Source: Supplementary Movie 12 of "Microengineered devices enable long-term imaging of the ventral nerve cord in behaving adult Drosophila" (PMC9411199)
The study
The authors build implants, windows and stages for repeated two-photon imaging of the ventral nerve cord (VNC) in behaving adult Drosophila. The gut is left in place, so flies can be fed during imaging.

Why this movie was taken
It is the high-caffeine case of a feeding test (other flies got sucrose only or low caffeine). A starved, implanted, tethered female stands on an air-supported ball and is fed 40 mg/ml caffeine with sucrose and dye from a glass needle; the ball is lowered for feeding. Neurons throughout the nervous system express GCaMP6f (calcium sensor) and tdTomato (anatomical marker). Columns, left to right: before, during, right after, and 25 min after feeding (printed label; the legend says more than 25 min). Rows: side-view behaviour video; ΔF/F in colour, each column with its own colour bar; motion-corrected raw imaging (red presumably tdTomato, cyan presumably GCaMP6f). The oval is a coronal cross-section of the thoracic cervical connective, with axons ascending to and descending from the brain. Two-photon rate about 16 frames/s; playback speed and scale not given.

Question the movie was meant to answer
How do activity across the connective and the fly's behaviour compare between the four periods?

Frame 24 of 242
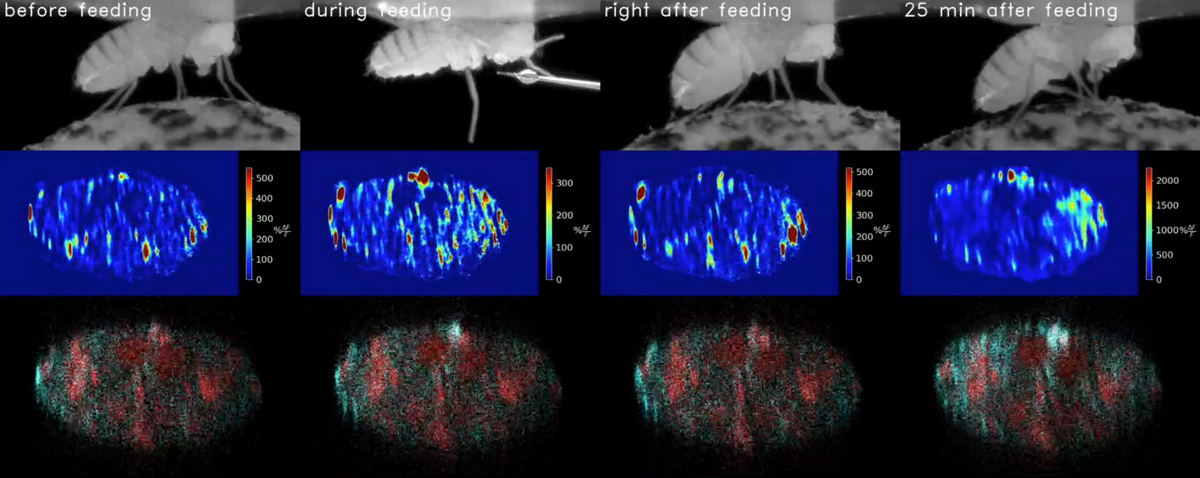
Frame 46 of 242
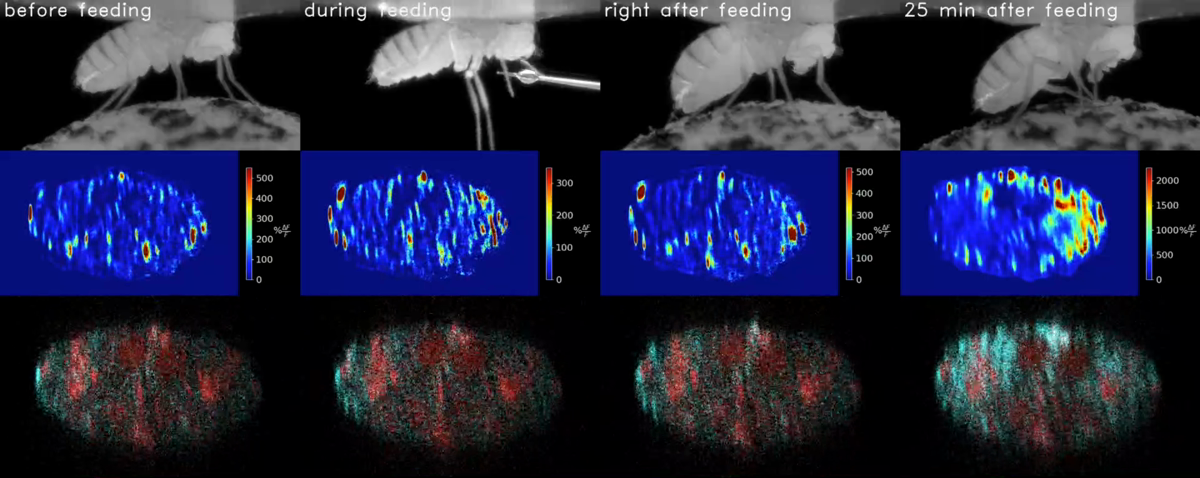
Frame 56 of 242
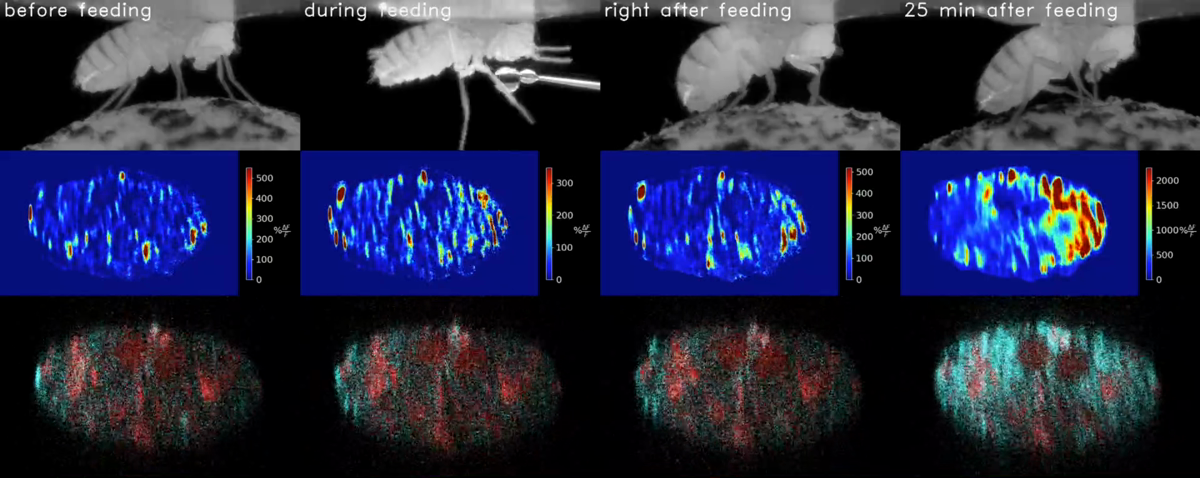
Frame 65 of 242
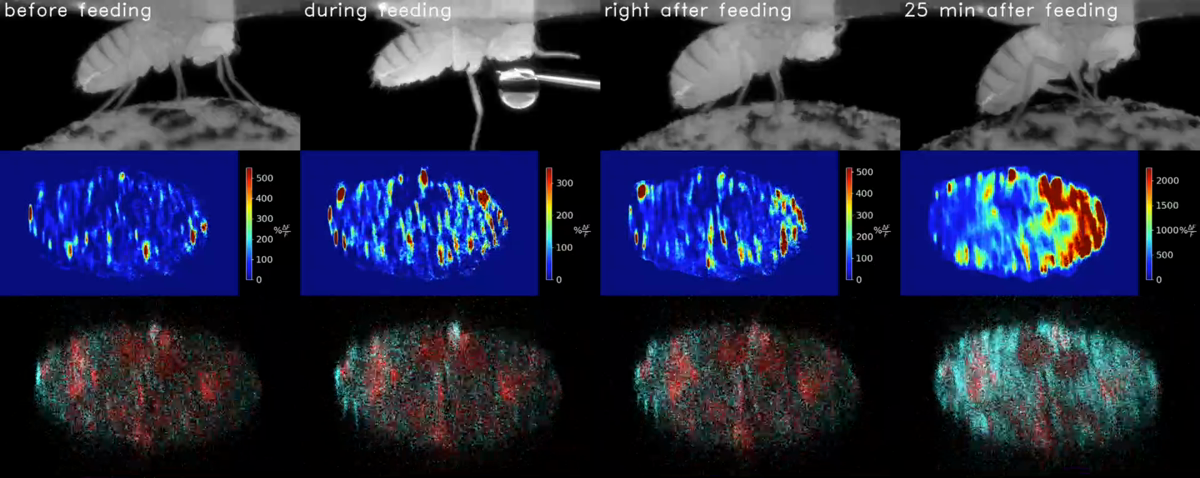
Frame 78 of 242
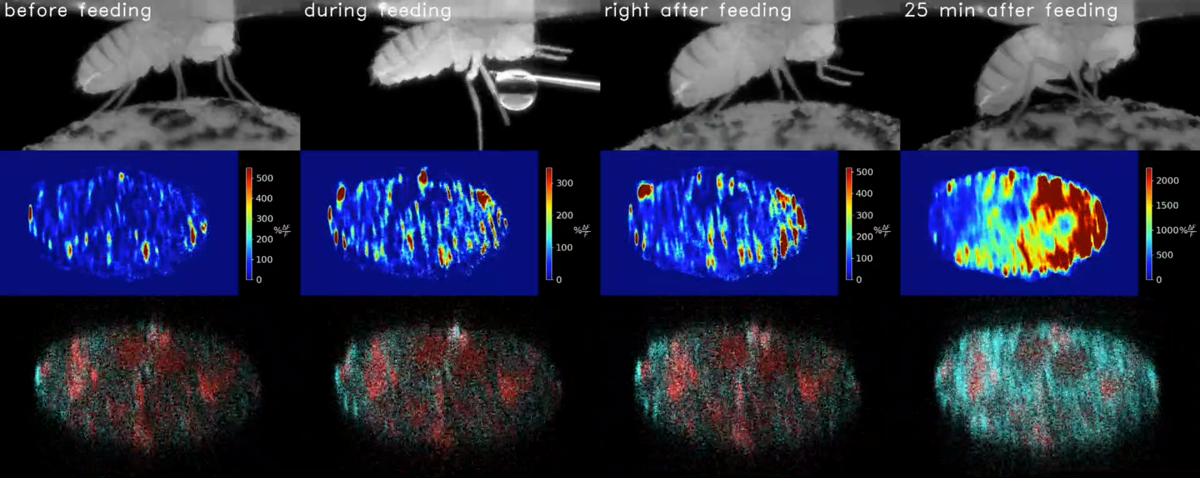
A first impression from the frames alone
The calcium rise spreads as a largely contiguous territory rather than as scattered functional groups. Seen: isolated dorsolateral streaks merge (frames 14-49), the dorsal half fills in raw GCaMP while the ventromedial zone still looks tdTomato-dominated (56-69), and that zone then fills (76-97). Walking before feeding instead recruits scattered spots. Established: neighbouring connective axons can belong to different neurons, ascending and descending. Inference: a spatially continuous advance could reflect a local ionic spread such as extracellular potassium, as in spreading depolarisation, or a delay map set by when different brain and VNC regions are recruited. The two make different predictions about spikes and about direction along the cord.

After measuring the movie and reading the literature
Caffeine calcium wave fills neck nerve in blocks
After a large caffeine meal, calcium in the fly's neck nerve bundle rises first in the upper left and right and later in the lower middle and two giant nerve fibres, and in three of five waves the two zones are separated by a sharper time step than a smooth spread with matched noise would give.

Half an hour after a strong caffeine meal, calcium climbs through almost the whole neck connective. Does it spread as one territory, and would that mean an ionic front?

Mechanism first: nothing here measures spikes, voltage, potassium, cell class or direction along the cord, so cause stays untested.

The spread is real. Raw sensor signal rises about threefold, and none of eight sucrose or low-caffeine columns does this. The lopsided ΔF/F picture misleads: the raw rise is equal on both sides. In this wave timing is contiguous, more than tdTomato texture or walking changes and far more than shuffled blocks. By frame 60 there are two patches, one per side, and by frame 70 one. The first reader's observation stands.

Is it a front? The firmest evidence against a purely positional one is the two giant fibres. They lie between early flanking axons, yet rise later than both flanks in five of five waves from three flies, at about the time of the ventral midline. Their large volume could contribute to the delay.

A step between early and late zones is less general. Against surrogates with a smooth trend and matched noise, the jump is larger in three of five waves, from two of three flies. It is marginal in fly 3 and absent in fly 1's second wave. Other measurements go against it: a held-out step model is no better than a smooth surface overall, timing correlates with distance from the dorsolateral edges, and zones transfer between waves better than a smooth fit in fly 2 but not in fly 1. My first comparison of two domains with a gradient was circular and is withdrawn.

So a delay map is favoured over an ionic front in the connective, at about 60 to 15%. Locust potassium surges do not pass along connectives. Descending axons lie dorsally and ascending ones ventrally in the neck, so a brain-then-cord order is an attractive inference, though the giant fibres, which descend, are late. Seizure-like firing, depolarisation of the parent neuropils and store release all remain open.

The paper already reports the order, with regional traces and peak-time maps in three flies, and calls the origin unclear. What is added is a contiguity measurement and a mixed step test, on compressed video without scale. This is a modest extension of a published result, not a new phenomenon.

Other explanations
1. Ionic front or spreading depolarisation crossing the connective: about 15%. For: large, slow, contiguous, time correlates with distance (r 0.54-0.75), and fly 1's second wave shows no step. Against: giant fibres out of positional order 5 of 5, though their large volume could delay them; locust potassium surges spread in ganglia but not through connectives (also).
2. Spreading depolarisation or seizure in brain and cord neuropil, read out by axons: about 30%, overlapping the best explanation as its cause. For: fly brain shows recurrent potassium surges under ouabain. Against: rigid pose with micromovements, not limp coma. Untested: potassium and voltage.
3. Caffeine releasing stored calcium inside axons: about 20%, also able to cause staged timing if axons differ. For: known action, raised by the authors, who think it may be unlikely on ingestion. Against: repeated, bilaterally ordered waves. Untested: store block.
4. Display, focus or bleed-through: about 3% for the raw pattern; it does explain the right-sided ΔF/F.
5. Blur and motion correction as the whole cause of contiguity: about 10%. They add short-range smoothness, but walking maps from the same pipeline are less contiguous.

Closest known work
Nearest: PMC9411199 (opened; source). Same waves, order, giant-fibre lateness and peak maps. Left as new: a contiguity measurement in one wave and a step test that is positive in 3 of 5.
PMC12222017 (opened, passages): descending axons dorsal, ascending ventral; anatomy, no activity.
PMC2137934 (opened, passages): locust potassium surges about 2 mm/min, recurrent under ouabain, not crossing connectives; no caffeine wave or calcium imaging seen in the passages.
PMC5579280 (opened, passages): locust chill-coma spreading depolarisation, 1.8 mm/min, confined to neuropil.
PMC3236231 (opened, passages): fly brain potassium surges with coma; propagation not measurable.
PMC5550430 (not opened, abstract only): mouse focal seizures follow homotopic connectivity.
Searches returned no other report of caffeine waves in the fly cord.

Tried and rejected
- Two-domain R2 and the border profile as proof of a step: withdrawn or replaced. The first is circular, and thresholding a noisy map makes a jump by itself (surrogates 0.27-0.35 of the range).
- Held-out step model versus cubic: no overall advantage.
- ΔF/F colour as a spread map: rejected, baseline effect.
- Early zone equals walking-active axons: rho -0.05.
- 'Giant fibres last': by half-rise they come slightly before the ventral midline in waves 3 and 5, by up to 9 frames.
- Dorsomedial first: by half-rise true in 2 of 5.
- Failed runs: a check returned nothing (rerun as 25-26); a check stopped partway (bimodality and distance correlations redone in a check: bimodality coefficient 0.51, 0.36, 0.74, 0.58, 0.59, with 0.555 for a uniform spread).
- Speed in µm/s: not given, no scale. Lag of very roughly 4-6 s is an eye reading of Supplementary Fig. 13e.

